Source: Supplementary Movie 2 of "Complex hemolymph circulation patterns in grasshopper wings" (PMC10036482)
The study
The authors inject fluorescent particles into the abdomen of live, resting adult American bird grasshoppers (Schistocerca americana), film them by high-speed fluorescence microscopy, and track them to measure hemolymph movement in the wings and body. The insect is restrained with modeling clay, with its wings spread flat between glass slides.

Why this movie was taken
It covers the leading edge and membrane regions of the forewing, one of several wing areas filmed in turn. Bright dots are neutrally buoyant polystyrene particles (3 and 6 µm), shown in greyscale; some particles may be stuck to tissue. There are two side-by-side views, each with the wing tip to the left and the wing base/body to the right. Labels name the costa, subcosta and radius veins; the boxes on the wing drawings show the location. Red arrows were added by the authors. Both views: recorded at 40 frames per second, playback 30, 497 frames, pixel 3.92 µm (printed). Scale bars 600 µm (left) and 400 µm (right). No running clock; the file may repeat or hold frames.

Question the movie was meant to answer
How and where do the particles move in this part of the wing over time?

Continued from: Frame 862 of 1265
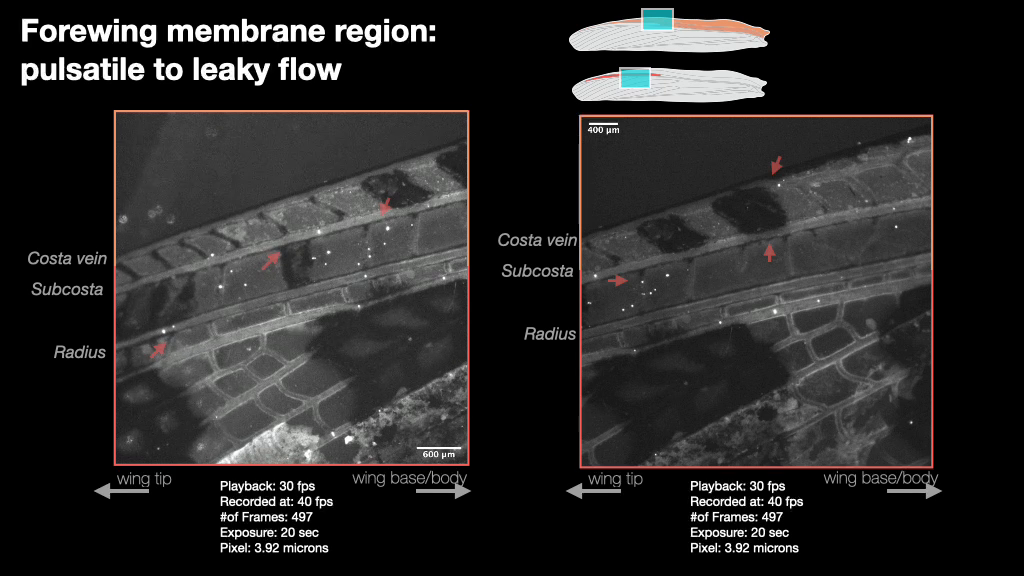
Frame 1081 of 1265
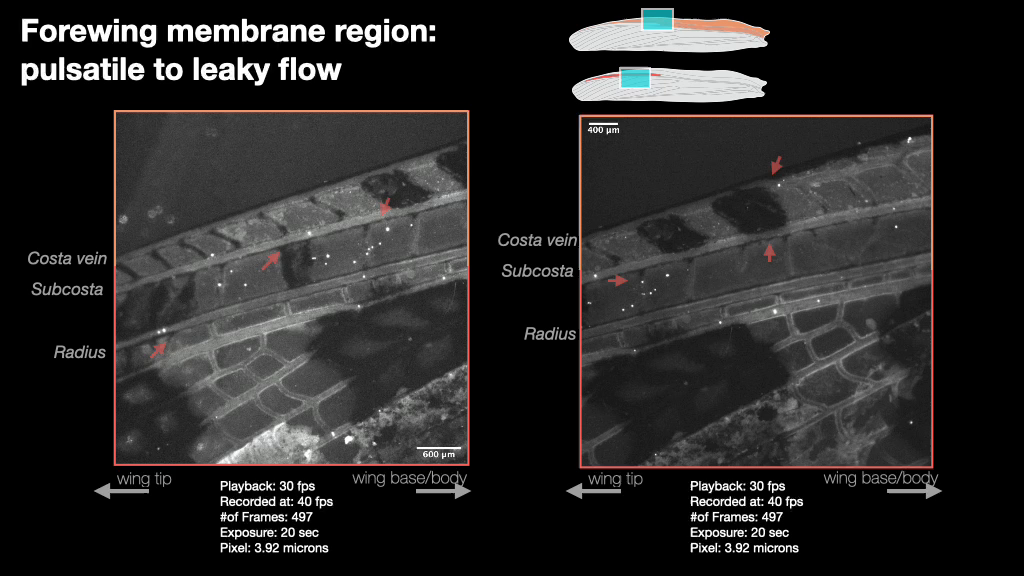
A strong pulse delivers a tracer from the subcosta into the membrane in the tip-side view, by the same kind of route as at the base-side cross-vein. The subcostal tracer, nearly idle since the previous surge, runs about 1.3 mm in 1.2 s, peaking near 1.6 mm/s. It turns down a cross-vein and stops among the membrane tracers. It thereby becomes part of a slanting string between subcosta and radius, which was therefore assembled partly by a fast burst and not by leakage alone.

The radius swings the other way: its rear tracer is thrown about 0.5 mm baseward and its front one about 0.3 mm. Both then return tipward more slowly over 1-2 s, meet, and open again to about 80 µm. The pair ends roughly 80-150 µm farther tipward than before, a small gain beside the size of the swing. Unequal excursions may mean different depths in the tube or drag at the wall.

After the burst, string members creep only slightly, so pulsatile supply gives way to slow flow between the sheets. The base-side view is held.

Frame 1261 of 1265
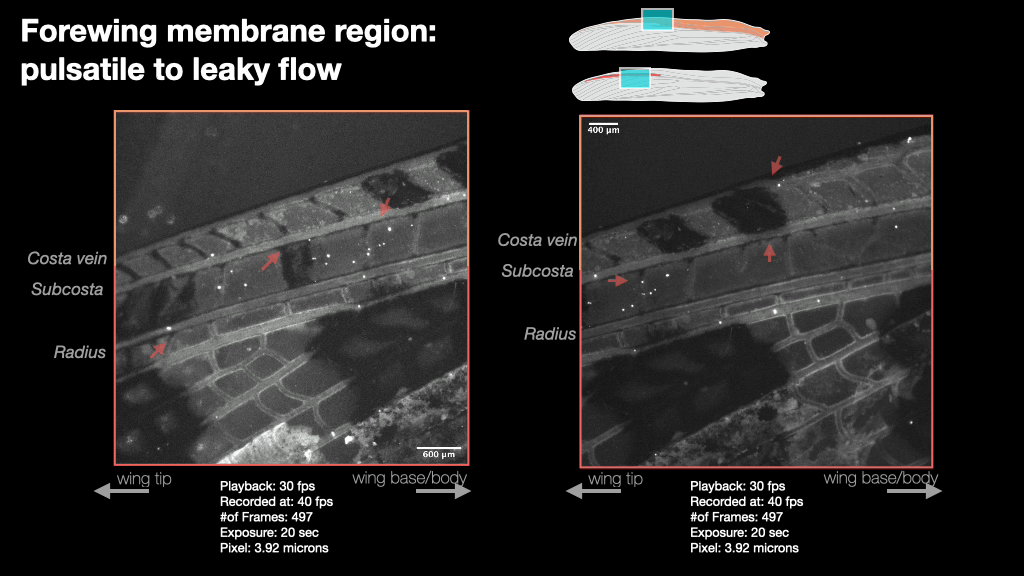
Another pulse begins in the tip-side view and the recording stops partway through it, after only about 0.8 s; the rest of the file is a held picture. Two tracers enter the subcosta from the base side, the leading one moving tipward at about 1.3 mm/s, so the leading vein is filling again.

The radius turns baseward at nearly the same time: the front tracer slips back about 160 µm and the rear one about 80 µm until they overlap. In the membrane, the two string members nearest the subcosta jump about 50-110 µm baseward, mostly within 0.4 s, while those nearer the radius hardly move. The membrane is thus pushed with the pulse, in the same direction as the radius, rather than drained by steady seepage. A shared return toward the base while the leading edge fills would explain this, but the end of the stroke was not recorded.

The base-side view is still held, so its fixed tracers say nothing about adhesion.

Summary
The forewing's leading edge is driven by slow, strong pulses of hemolymph that feed both the veins and the space between the cuticle sheets. The base-side view plays only from about frame 64 to 560, and the tip-side view from about 617 to 1114 (12.4 s each at 40 frames per second); all else is held picture and says nothing about rest or adhesion.

Base-side pulses start near frames 157, 307 and 454, 3.7 s apart. In each, tracers in the subcosta, and a tracer in the costa, run tipward for about 1.2 s, up to 1.4 mm and at 1-2 mm/s, then slip back more slowly. Radius tracers move in antiphase: the best-followed one goes 0.2-0.25 mm baseward in each pulse and partly returns. In the third pulse two tracers leave the subcosta by a cross-vein and enter the membrane. The tip-side view repeats this: pulses peak near frames 631, 768 and 983, the third sends a tracer into the membrane, and a fourth is cut off at the start.

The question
The movie answers this well for these spaces. Flow is tipward, pulsatile and net outward in costa and subcosta; to and fro in the radius, opposite to the subcosta; and slow and patchy in the membrane, where most tracers rock by tens of µm or stay fixed. The cross-veins link the two regimes, as in the authors' title, "pulsatile to leaky flow". Net radius direction differs: the best-followed base-side tracer gains about 0.12 mm baseward per cycle, but tracers at the wing-tip end of that view leave tipward. Tip-side costal flow remains unresolved, because no tracer was followed there.

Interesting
1. Tracers turn out of the subcosta into the membrane at a cross-vein in both views, during the forward stroke. One base-side tracer reached that junction in the second pulse, halted and retreated, then passed in the third. I am confident of the transfer, less sure why it needed another pulse. The junction may be narrow or the tracer may have been off the main stream. Sectioning or micro-CT of such a junction, with tracers of two sizes, would test this.

2. Subcosta and radius move in antiphase, and membrane tracers rock baseward with the radius. This could be one loop, in which filling the leading veins displaces fluid back along the radius, or suction at the base drawing on the radius while the leading veins refill. Pressure recording at both veins, then with the wing heart disabled, would separate them.

3. Pulses come every 3.4-5.4 s (peak to peak), much slower than the 0.8-1.0 per second of this species' heart [PMC2672055]. In the authors' separate wing-heart movie, bouts of thoracic movement come every 3.3-5.9 s. That similarity makes wing-heart or body pumping a better guess than single heartbeats, but the recordings are not simultaneous. Filming wing, wing heart, dorsal vessel and abdomen together would decide it.

